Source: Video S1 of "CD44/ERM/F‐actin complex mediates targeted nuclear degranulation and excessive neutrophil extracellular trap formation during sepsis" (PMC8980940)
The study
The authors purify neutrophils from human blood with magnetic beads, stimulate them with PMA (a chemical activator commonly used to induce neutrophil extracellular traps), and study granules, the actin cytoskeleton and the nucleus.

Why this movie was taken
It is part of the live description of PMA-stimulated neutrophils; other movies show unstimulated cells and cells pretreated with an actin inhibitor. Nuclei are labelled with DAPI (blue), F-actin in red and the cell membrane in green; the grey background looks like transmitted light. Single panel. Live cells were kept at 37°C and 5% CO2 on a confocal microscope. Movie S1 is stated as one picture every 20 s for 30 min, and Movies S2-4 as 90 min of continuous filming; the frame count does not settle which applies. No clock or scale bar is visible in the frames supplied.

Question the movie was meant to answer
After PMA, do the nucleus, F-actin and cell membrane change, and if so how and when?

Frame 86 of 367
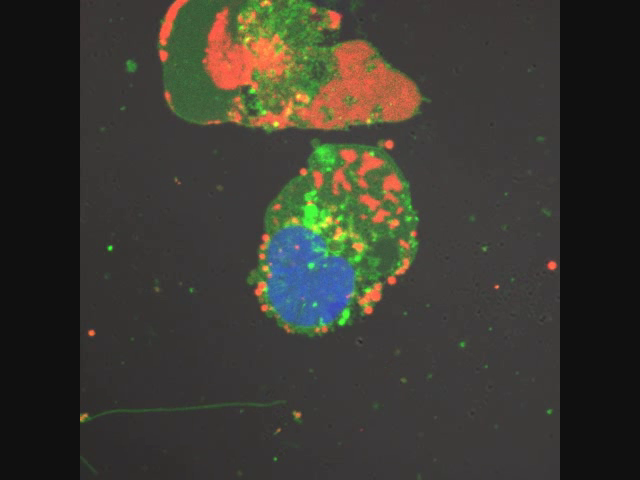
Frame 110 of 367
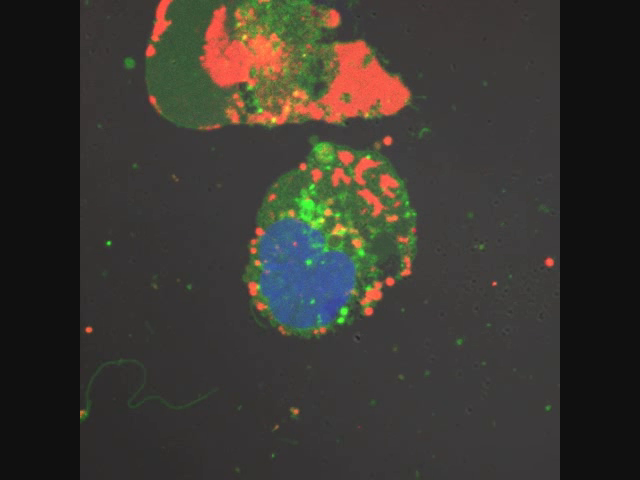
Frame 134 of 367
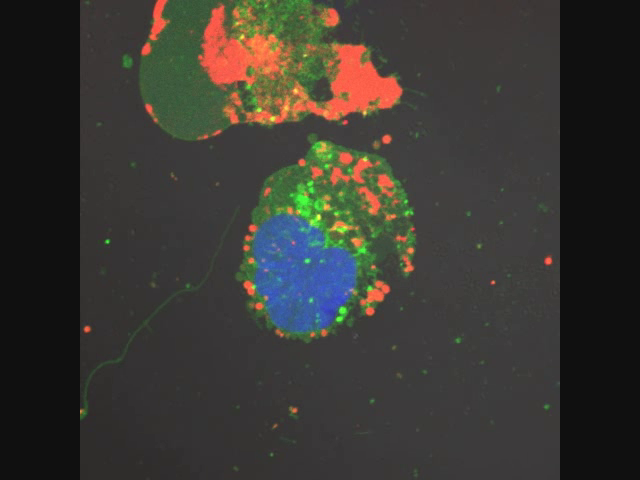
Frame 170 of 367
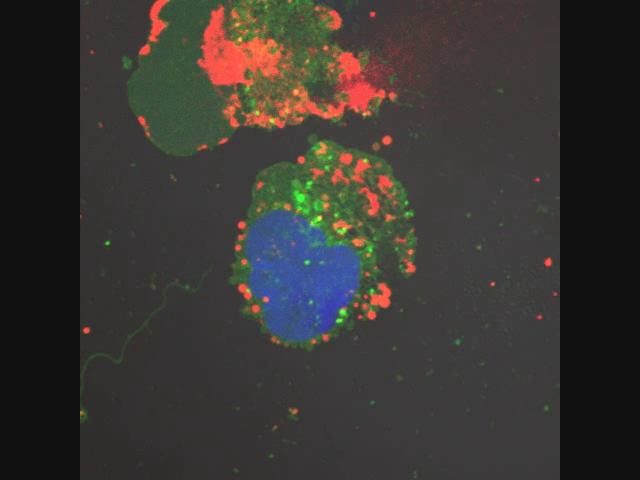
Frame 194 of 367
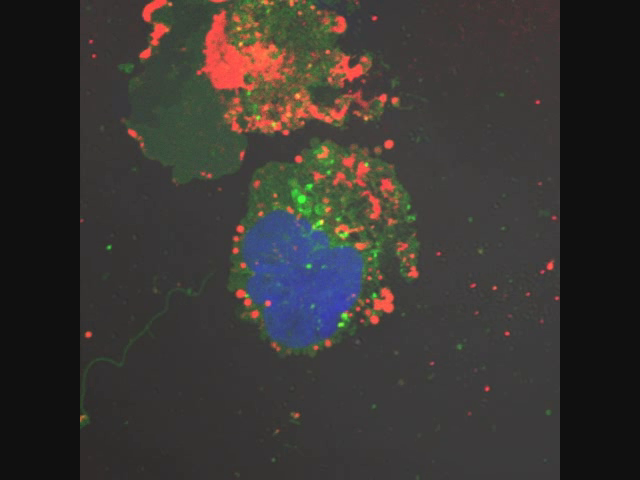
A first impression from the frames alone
The smooth bulge may be a swelling, poorly stained nucleus or chromatin cloud, not a cytoplasmic bleb. Seen: a homogeneous zone free of vesicles and F-actin label starts as a crescent between the body and edge, expands steadily with a round front, loses its border at about frames 188-194 and spreads as a sheet. The sheet's membrane label fades while it acquires a faint DAPI-range tint that does not follow that label. Known: chromatin swelling in trap formation excludes organelles and ends in release. Inference: a bleb explains the shape, but dilute DNA swelling in this cell would also explain the exclusion of organelles, the steady growth, the failure and the late tint. If so, the neighbour, not the central cell, reaches trap release in this movie. The very weak signal and the lack of fibres argue for caution.

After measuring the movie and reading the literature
Smooth bulge bursts; unstained nucleus or fluid unresolved
In one neutrophil beside the main cell, a smooth, granule-free bulge grows and bursts into a thin sheet that only afterwards gains a very faint DNA-dye tint, so it may be a poorly stained swelling nucleus, but a fluid-filled swelling explains it almost as well.

What is untested comes first. Nothing in this movie labels DNA in the neighbour independently, and the one direct check, DAPI signal in the intact bulge, shows no consistent excess. The bulge's identity is therefore inference from one cell.

What is seen is solid. One neighbouring neutrophil, in one movie, opens a smooth zone free of granules and F-actin label. It starts by frames 50-53 as a slit about 6-12 px wide, grows about tenfold by frame 191, becomes ragged at 188-194 and spreads as a fading sheet. Its green label thins while total green stays roughly constant from frame 131 to 191, as if a closed space were diluting its contents.

After rupture a faint blue excess builds up, 3.3-5.5 counts of 255 at frame 362. It is confined to the sheet's footprint when compared at equal distance from the central nucleus, and it rises while green falls. It is neither green bleed-through nor a symmetric glow. It may still be chromatin from the central cell, or partly colour drift: the open background itself shifted 3-5 counts earlier in the file.

The best support for a nucleus comes from S2-S4, one continuing field. One cell there has smooth granule-free lobes with almost no blue at first, which later prove strongly DNA-positive, so weak DAPI does not exclude a nucleus. One stained cell has chromatin behind a patchy F-actin rim, similar to the red rim outside this bulge.

Several measurements go the other way. The zone begins as a slit rather than a rounded body. In the analogue cell one lobe showed no blue excess at the same early time. Of two blebs measured in that field, one stayed free of blue but the other turned blue, so a tint does not by itself mark a nucleus. A green-poor area at frames 41-47 seemed to lie where the red mass later forms, which would place the nucleus elsewhere, but green profiles cannot separate it from the future bulge.

I put an unstained swelling nucleus at about 40%, clear fluid or a bleb at 38% and a vacuole at 22%. The claim that the neighbour rather than the central cell reaches trap release is possible and unproven.

The paper reports nuclear loss and DNA release after PMA, but I found no account of this cell in its text passages, six main figures or supplement. Chromatin swelling that bursts neutrophils is established. Even if right, this adds mainly a caution about staining.

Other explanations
1. Fluid-filled hyaline cytoplasm or bleb opening under the cell edge in a dying cell, about 38%. For: starts as a slit, homogeneous, content dilutes as it grows, no DAPI while intact. Against: red label fills the other granule-free lobe but not this zone; red rim lies outside it.
2. Large vacuole, about 22%. For: internal slit-like start, smooth, actin- and organelle-free; clear vacuoles are seen in the S2 and S6 cells. Against: does not itself predict the late tint.
Source of the late tint, a separate question. (a) DNA of the neighbour, about 45%. (b) Chromatin from the central cell spreading into the sheet, about 30%: for, excess peaks at 60-90 px and the gap is bluest, and the central nucleus dims and frays; against, it is still +2.0 at 120-160 px inside the footprint and absent outside. (c) Colour drift, compression or display, about 25%: for, open background itself drifted 3-5 counts between frames 26 and 146, and the left edge rises late too, and linear unmixing left no clear excess; against, footprint confinement.
3. Green bleed-through: rejected, opposite time course.
4. Symmetric glow of the central nucleus: rejected, excess only up-left and within the footprint.

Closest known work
PMC6138659, Neubert 2018 (opened by passages), nearest: in live PMA-stimulated human neutrophils chromatin swells, the nuclear envelope ruptures, chromatin reaches and bursts the plasma membrane. Same: swelling and rupture. Differs: chromatin stained and visible there, nearly unstained here. What would be left as new is only a staining caveat.
PMC10418979, 2023 (opened by passages): spreading, nuclear swelling, ejection including through one ruptured membrane region; fixed time points, Hoechst.
PMC7817837 (abstract only): expanding blebs have more fluid cytoplasm; bears on the bleb rival.
PMC7502743 (listing only): reply on early actin disassembly in NETosis.

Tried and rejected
Linear unmixing of blue from red and green: illumination gradients dominated, no usable residual and no clear sheet excess. Hidden DAPI in the red mass: B 71-74 against 70-72 in the right lamella, not informative because red is near saturation. Left-edge background alone gave an apparent +4 excess in the intact bulge; it vanished against right and lower backgrounds. Separating the early green-poor oval from the future smooth zone by green profiles: not possible. Splices: regular 6-frame steps, none found. A search for DAPI-negative nuclei gave no match.

